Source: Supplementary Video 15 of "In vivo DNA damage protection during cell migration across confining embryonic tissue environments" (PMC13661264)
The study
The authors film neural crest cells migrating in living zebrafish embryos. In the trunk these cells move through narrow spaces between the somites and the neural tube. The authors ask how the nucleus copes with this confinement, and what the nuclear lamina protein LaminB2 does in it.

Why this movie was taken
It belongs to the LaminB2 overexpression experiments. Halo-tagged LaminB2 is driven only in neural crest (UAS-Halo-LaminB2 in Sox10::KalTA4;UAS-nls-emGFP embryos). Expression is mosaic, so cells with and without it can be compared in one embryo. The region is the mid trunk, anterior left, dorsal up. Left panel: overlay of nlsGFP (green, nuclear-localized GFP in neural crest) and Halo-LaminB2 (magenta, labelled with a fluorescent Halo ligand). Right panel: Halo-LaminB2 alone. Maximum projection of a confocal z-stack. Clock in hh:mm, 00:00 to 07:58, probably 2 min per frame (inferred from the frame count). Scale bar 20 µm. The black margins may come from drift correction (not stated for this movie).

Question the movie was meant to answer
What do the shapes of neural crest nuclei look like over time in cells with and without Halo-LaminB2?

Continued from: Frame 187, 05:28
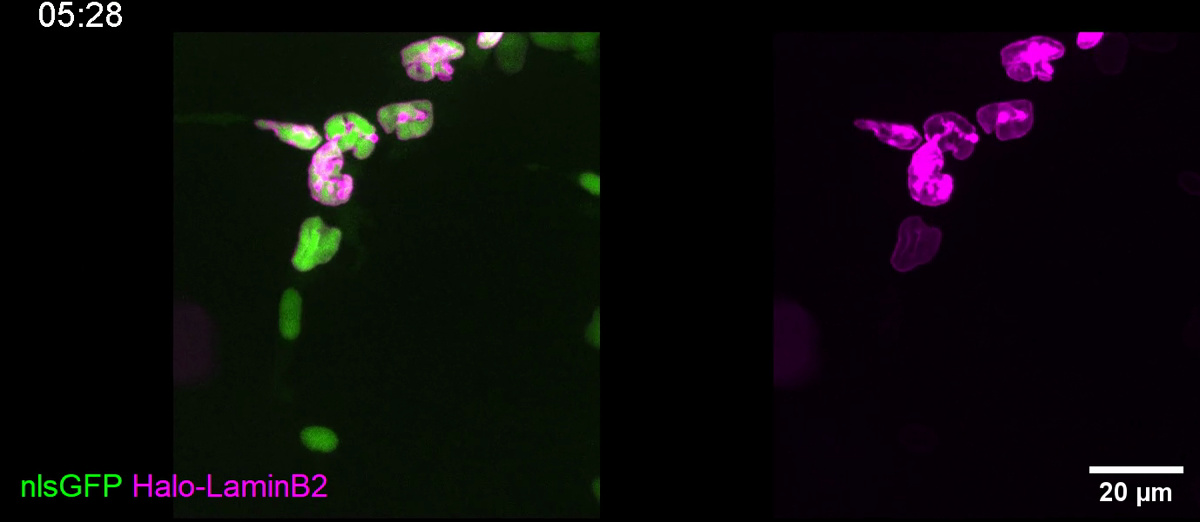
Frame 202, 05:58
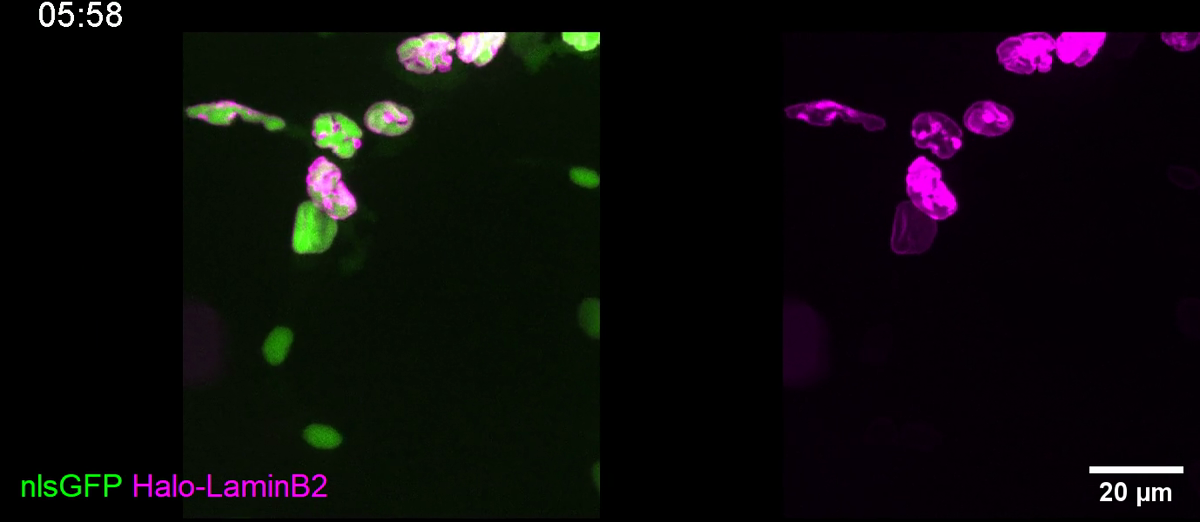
The ragged anterior strong expresser now threads its nucleus along the process it was pointing down, showing that heavy folding does not prevent extreme elongation. Its front tip advances about 15 µm and the nucleus stretches from roughly 14 to over 20 µm. It thins into a strand by 05:48, and by 05:58 most of its width lies in front, with a narrow trailing tail. This resembles the front sister's squeeze and fits traction through a gap, but Halo-rich lines and foci remain. nlsGFP stays mostly nuclear, so no gross rupture is evident; whether the nucleus rounds up afterward is the telling test.

The rear sister, almost without Halo-LaminB2, springs from rod to short oval, advancing about 7 µm, mostly within 4 min.

The compact strong expresser closes its C and tilts against the weakly expressing second cell, whose crease persists. Behind it, the notched nucleus rounds into an oval but keeps its central fold, so outline can recover without unfolding.

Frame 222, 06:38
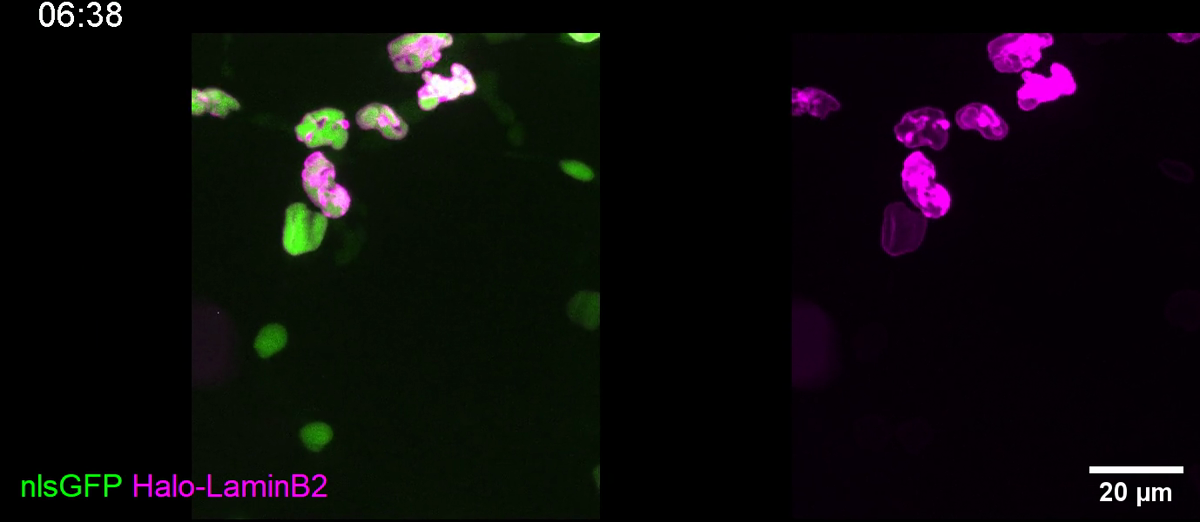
The anterior strong expresser brings the rear of its nucleus forward quickly but does not clear its folds. Its tail retracts about 10 µm between 05:58 and 06:06, and by 06:12 the visible nucleus is short and broad, still crossed by Halo-rich lines and foci. From about 06:02 its front meets the edge of view, so full rounding cannot be judged. Tension probably relaxed as the rear was drawn forward, while the excess lamina or envelope stayed folded.

Dorsally, the brightest expresser leaves its neighbour and descends roughly 8 µm, mostly by 06:18, with a jagged, many-lobed nucleus. From about 06:18, and clearest at 06:32–06:38, a small leading lobe is rich in nlsGFP and relatively poor in Halo-LaminB2, perhaps a bleb where the lamina is thin, although differences in depth could contribute. nlsGFP stays nuclear, so gross rupture is unlikely.

In the stalled chain, the compact nucleus becomes more two-lobed, the foci-bearing one arches and the notched one bends around its persistent fold. The second cell also stays creased, whereas the two sisters with almost no Halo signal become rounder and remain smooth.

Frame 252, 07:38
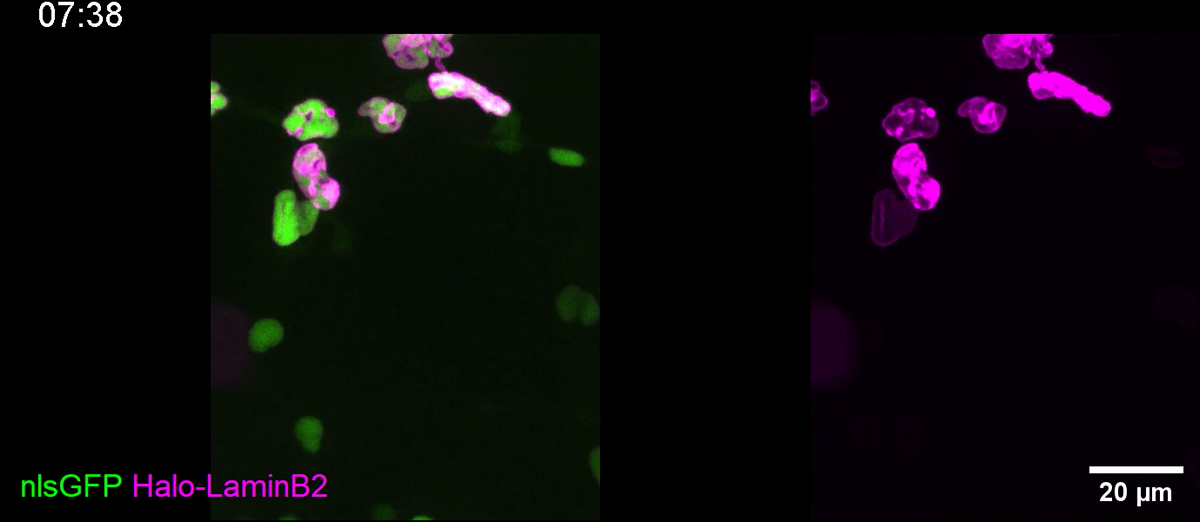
The brightest expresser straightens out its jagged nucleus by stretching it, so strong Halo-LaminB2 does not rule out large deformation or a smoother outline. Its many lobes merge into a rod by 07:18, lengthening from about 14 to 19 µm, and by 07:38 the rod has swung to point posteriorly and ventrally, toward a faint nlsGFP-positive strand, perhaps its own process. Tension has probably drawn out the slack envelope, but Halo-rich streaks remain inside. The nlsGFP-rich patch thins to a sliver at 07:34 but stands out again at 07:38 on the same nucleus, without obvious leakage. A bleb or lamin-poor patch of envelope can therefore outlast a large shape change.

The neighbouring notched nucleus narrows into two lobes, then compacts by 07:38 with its central fold intact. The foci-bearing and compact nuclei stay folded and nearly stationary.

Nuclei with less Halo-LaminB2 are not fixed in shape either: the second cell's crease deepens into unequal lobes by 07:28, and the front sister tapers ventrally by 07:38 without internal folds. One nucleus in the next posterior stream, almost without Halo signal, breaks the pattern. Notched by 07:14, it is nearly split into two lobes by a deep crease at 07:38. It keeps its nlsGFP, so confinement or early prophase could explain the crease; excess lamin cannot.

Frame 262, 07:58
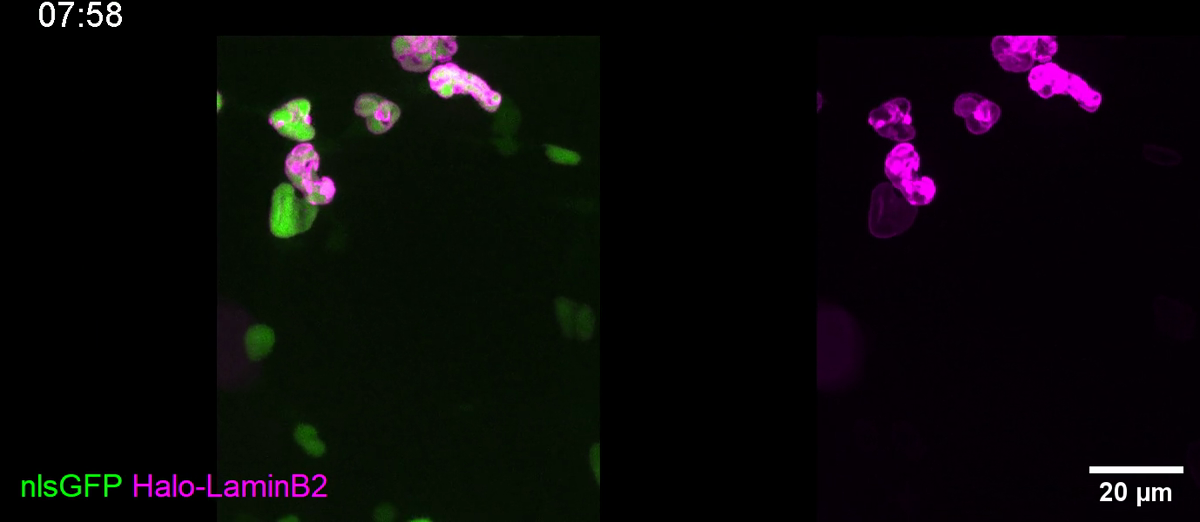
Nuclei at every Halo-LaminB2 level are still deforming as the movie ends, and they differ mainly in what happens to their folds. The foci-bearing nucleus contracts by 07:48 into a smaller, cleft shape, gathering its Halo-rich foci and lines toward the centre. The notched one spreads into three lobes around its central fold, and the compact one deepens its waist. The brightest expresser narrows at the front while its rear stays broad and streaked and keeps its nlsGFP-rich lobe, so stretching has cleared neither folds nor lobe.

The second cell partly fills its cleft, though a crease remains. The front sister, almost without Halo signal, becomes a smooth-edged, waisted rod from about 07:52 with little advance, so local squeezing or pulling probably bends it. The equally Halo-poor nucleus in the next posterior stream stays split into two lobes by its crease at 07:58, so deep folding does not require extra LaminB2.

Overall, dense, persistent internal folds and foci track Halo-LaminB2 better than outline does, fitting excess envelope or lamina. Confinement deforms both groups, however, and few cells, unquantified levels and projection limit the comparison; reduced stiffness or slower migration cannot be inferred.

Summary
Trunk neural crest cells migrate ventrally between somites and neural tube, and their nuclei deform as tissue squeezes and cell forces pull on them. Halo-LaminB2 incorporates at the nuclear rim at graded levels. The posterior leader, almost without Halo signal, advanced early (00:00–00:16) while its nucleus tapered, waisted and then became rod-shaped. Behind it, strong expressers formed a slow, crowded chain; their nuclei changed outline repeatedly but kept Halo-rich folds and foci. Between about 02:32 and 03:22, four cells with low, intermediate or no Halo signal divided, including this leader and the front cell of the next stream: nlsGFP spread into the cytoplasm, then returned to smooth daughter nuclei. A fifth, at the dorsal edge of view, probably did so at 00:34–00:58. One daughter of the leader pinched into a dumbbell by 03:42 and recovered an oval by 04:22. Strong expressers also deformed greatly: one probably squeezed past a neighbour at 01:38–01:54, one threaded into a strand by 05:58 and pulled in its tail by 06:06, and another became a rod by 07:18, all still folded inside. Nuclei were still deforming at 07:58.

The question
The movie answers this partly. Nuclei with almost no Halo-LaminB2 are mostly smooth-edged; they bend, taper and waist, but usually recover ovals (leader's daughters, 03:04–06:38). One exception, in the next posterior stream, is split by a deep crease from about 07:30 to the end. Strong expressers are lobed, creased and filled with Halo-rich folds and foci that persist as outlines change (02:02, 03:04, 05:58, 07:58); one keeps an nlsGFP-poor bud from about 00:54 to the end. Outline alone separates them poorly: weak expressers indent, and strong expressers can form ovals or rods. The two most contorted non-strong nuclei, the second posterior cell (creased to 07:58) and the scalloped nucleus in the anterior file (multilobed until it divided), carry about twice the Halo signal of the smooth ovals and half that of strong cells, so folding may be graded with level. Dense, persistent internal folding is the better contrast. The sample is small, display levels are uncalibrated, projection overlaps nuclei, and Halo signal makes folds easier to see in strong expressers.

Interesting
1. At least four cells below the strong range divided, but no strong expresser was seen to. Mitosis may reset nuclear shape, so non-dividing cells would keep their folds; excess LaminB2 could also delay division. Position is a serious alternative: most trunk crest leaders divide while migrating, most followers before [PMC9129880], and the strong expressers here sit mainly among followers. Confidence is low. Track many cells with a chromatin marker and compare division rates and daughter shapes across Halo levels within each chain position.

2. Three cells developed internal folds or clefts shortly before losing nuclear nlsGFP (about 02:22–02:54), one of them almost without Halo signal. These could be prophase invaginations, so some folding may reflect cell cycle rather than confinement or lamin. Confidence is moderate. Combine a cell-cycle reporter with membrane and microtubule labels.

3. Most strong expressers gain Halo signal: mean displayed intensity rises about 1.5- to 2-fold in several nuclei by mid-movie and some become saturated, while the foci-bearing one and the second cell change little. Continuing accumulation could add lamina or membrane faster than the nucleus accommodates it, although depth, compaction and overlap could contribute, and nlsGFP also rises. Full-length LaminB2 did not lobulate nuclei in one culture study, whereas an N-terminally truncated form did [PMC9243388], so the tag or tissue confinement may matter. Confidence is low to moderate. Measure volumetric Halo intensity against folding, use inducible expression, compare untagged and farnesylation-deficient forms, and test by electron microscopy whether foci are membrane folds or lamin aggregates.

